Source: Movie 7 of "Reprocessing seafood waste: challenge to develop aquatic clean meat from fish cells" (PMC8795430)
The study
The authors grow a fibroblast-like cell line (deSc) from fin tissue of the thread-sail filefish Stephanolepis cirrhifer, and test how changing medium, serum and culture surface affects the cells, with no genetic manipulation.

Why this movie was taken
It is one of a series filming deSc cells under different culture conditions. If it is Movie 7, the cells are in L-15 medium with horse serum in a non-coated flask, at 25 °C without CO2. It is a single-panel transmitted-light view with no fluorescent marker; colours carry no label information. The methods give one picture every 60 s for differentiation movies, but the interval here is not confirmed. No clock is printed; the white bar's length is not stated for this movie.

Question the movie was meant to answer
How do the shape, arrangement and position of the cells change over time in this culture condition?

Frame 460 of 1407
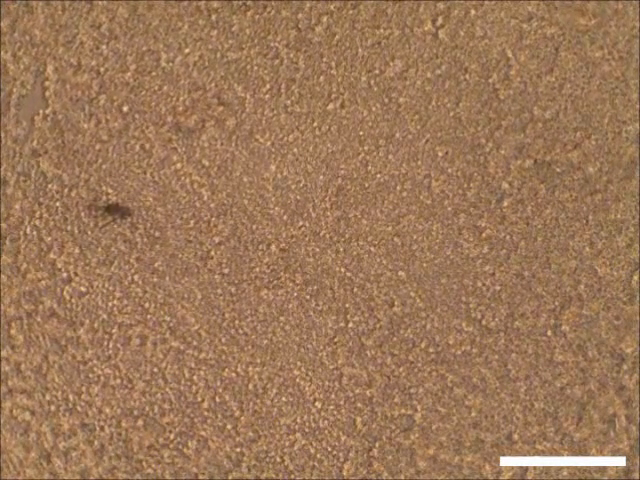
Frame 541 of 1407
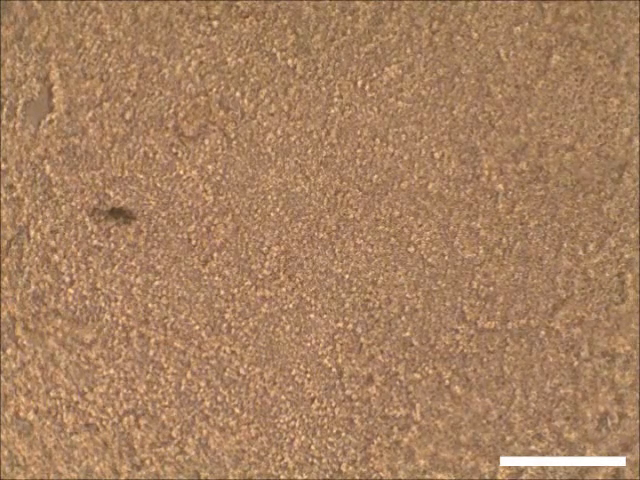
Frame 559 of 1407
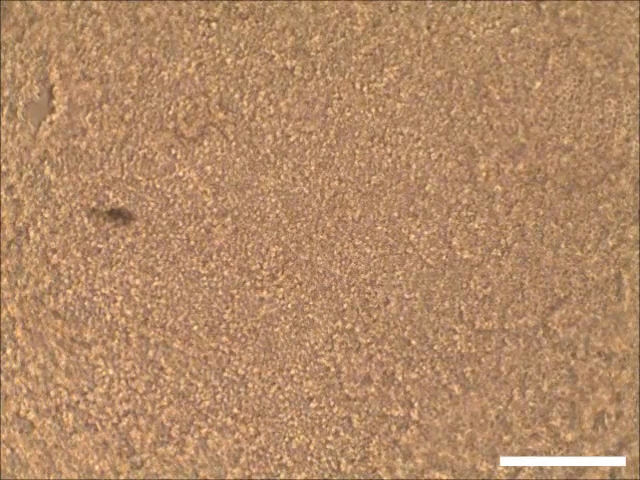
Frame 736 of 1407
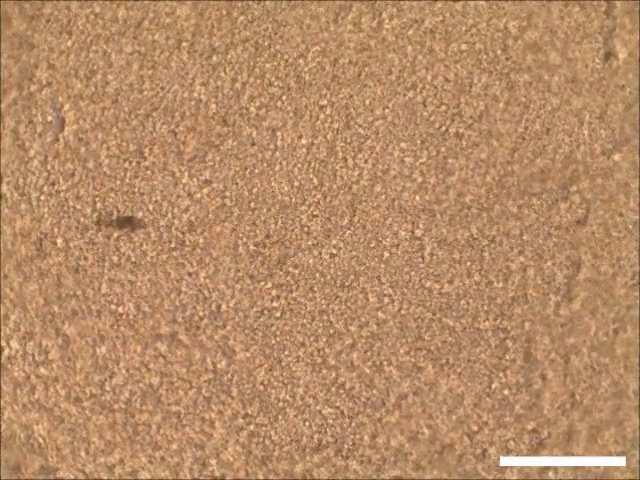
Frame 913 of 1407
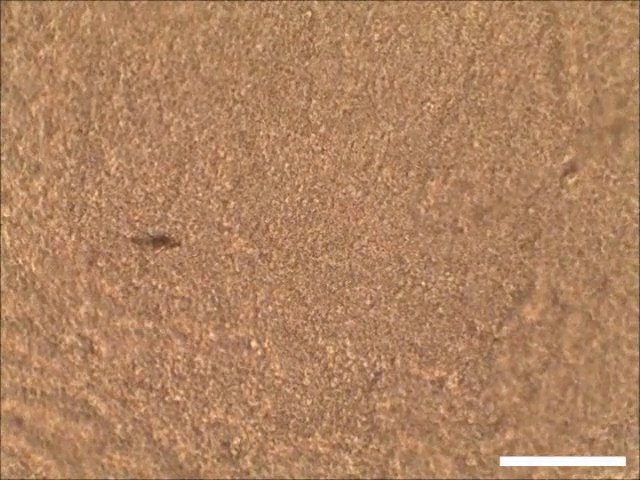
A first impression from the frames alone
A hole closes as contraction accelerates, favouring failing anchors over rising tension. Frames: the patch stays open and keeps much of its shape through the slow phase. It then narrows to a remnant and is gone by about frame 803 to 913, as the whole-layer rate climbs. The layer shortens only about 10% between frames 559 and 736, yet the patch loses about two thirds of its area, far more than uniform shrinkage would remove. Established mechanics: a hole in a sheet held at its edges widens when tension rises, whereas in a free sheet it shrinks with the sheet. Inference: the hole acts as a built-in stress gauge. Its closure at the acceleration argues that attachments were letting go rather than that cells pulled harder against fixed anchors. The excess closure needs something more, such as a contractile rim, local crowding or a flap folding over it. The notes left the cause of the acceleration open, and this is the best evidence in the movie for choosing.

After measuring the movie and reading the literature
A small gap fills as the layer shrinks
One small bare gap in a shrinking layer of fish cells fills faster than the shrinkage explains, but nearly all of dozens of earlier gaps did the same while shrinkage was slowing, so this gap cannot tell whether cells lost their grip or pulled harder.

What cannot be tested comes first: the movie holds no force, depth or inhibitor data, and the late event is one gap in one movie. For that gap, excess closure does speed up when the layer does, as the first reader's idea predicts.

The observation itself is real. A bare gap near the left margin stays open through the slow phase and is a sliver by frames 800-860. Hand outlines give 550 px at frame 541, 223 at 721 and 128 at 802; a texture measure agrees in trend. Surrounding tissue shrank in area only to 0.85 by 721 and 0.72 by 793. Passive shrinkage removes under a third of the gap; about three quarters is lost. After strain correction its height falls from 28-36 to 9-16 px but its greatest width only from about 20 to 14 px, so the ends fill more than the sides close.

The reading as a stress gauge is not supported. It needs a layer held at anchors that then let go. Yet from frame 1 the field shrinks almost uniformly and equally in both directions, losing about two thirds of its area before frame 541 (product of a check values), and all four quadrants later speed up gradually with no detachment front. A nearly free sheet is the simplest inference, though adhesion was not measured.

The movie also holds a control. Early gaps, followed one by one while shrinkage was slowing, behaved alike: over frames 1-61, 38 of 39 lost more area than tissue strain predicts, and 35 of 39 fell below half of that prediction; one grew. At a looser threshold it was 56 of 59. Closing beyond strain is therefore no signature of acceleration. The match is imperfect: early cells are looser and rounder, and small gaps are under-read.

The premise is unsafe too. Tethered fibroblast tissue, the nearest known case, closes wounds while tension rises, and anchored epithelia close non-adherent gaps through tension. In Movie 7 of this paper a large mesh widens while a small loop closes.

Two cautions remain. Brightness dips between frames 390 and 575 and shrinkage is slowest inside the dip, so an outside disturbance is possible. And Movies 6 and 7 are different recordings, so this is probably Movie 8, whose edges were freed with a spatula. The paper's text, Figs 4-6 and Supplementary Figs 3-4 do not report gaps or rates.

What is left is modest: small-gap infilling in a shrinking fish-cell layer. Its cell mechanism, and the cause of the acceleration, remain untested.

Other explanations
1. Anchors failing at the acceleration, gap as stress gauge (about 12%). For: excess closure and layer rate rise together after about 541-600. Against: 4 of 4 quadrants accelerate gradually without a front; shrinkage was near-affine long before; 38 of 39 early gaps show excess closure during deceleration; tethered tissue closes gaps while tension rises, and anchored epithelium closes non-adherent gaps through tension. No substrate force was measured, so it is unsupported, not excluded. 
2. Rising contractility (about 10%). Equally compatible with the timing; no force readout. 
3. Overlap or flap (about 15% as a contributor). For: textured cells spread in from the upper left, and the left margin defocuses from about 720-760. Against: no moving flap edge; the right wall stays put in tissue coordinates until late. Not testable without z. 
4. Detector or focus artefact (under 5% for the main loss). Hand and texture areas agree in trend; the last frames are blurred. 
5. Environmental step as trigger of the acceleration (open). Brightness drops from about 149 to 120 over 390-480 and recovers at 535-575; shrinkage is slowest in the dark interval and speeds up with recovery. Slowing began before dimming, so this is a confound only.

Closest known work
NEAREST, opened: PMC4799373. Wounds in tethered fibroblast microtissues close by whole-tissue contraction followed by cells filling in; after initial widening, tension rises to a peak at 10 h. Same: contraction plus infilling. Differs: cut wound, collagen matrix, mouse cells, known tethers. What is left as new: only the setting, one late gap in a freely shrinking fish-cell layer. 
PMC4309897 (opened): epithelial sheets close non-adherent gaps through tissue tension; blebbistatin re-opens them. 
PMC10008632 (opened): smooth-muscle multilayers open holes and tear off into clusters; opposite hole behaviour. 
PMC13274700 (opened): fibroblast sheets peel and contract in both dimensions after their edges are cut; no internal hole followed in the passages read. 
Title/abstract only: PMC6308197 (contraction of cells in non-adherent moulds), PMC12191693 (fish fin cell spheroids).

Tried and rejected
Texture thresholds of 0.025-0.035 missed the late remnant; replaced by frame-averaged thresholds and hand outlines. Local strain concentration as a full explanation: ring strain matches the field mean approximately, though the right half is lower. Detachment front by quadrant: none in 541-733; the upper-left quadrant lags after about 750, where focus is poor. Movie 7 as an anchored control: largest mesh grows from 44,148 to 69,330 px (361-631; not tracked as one identity), but a small loop at top centre closes in the same frames, so it gives no clean contrast. Per-gap control added at review uses whole-field affine strain, not strain around each gap; its 1-61 value (0.663) differs from the earlier 0.710, and the result holds with either in direction. Literature searches gave no closer match. Frame interval and scale are unconfirmed, so no physical units are given.

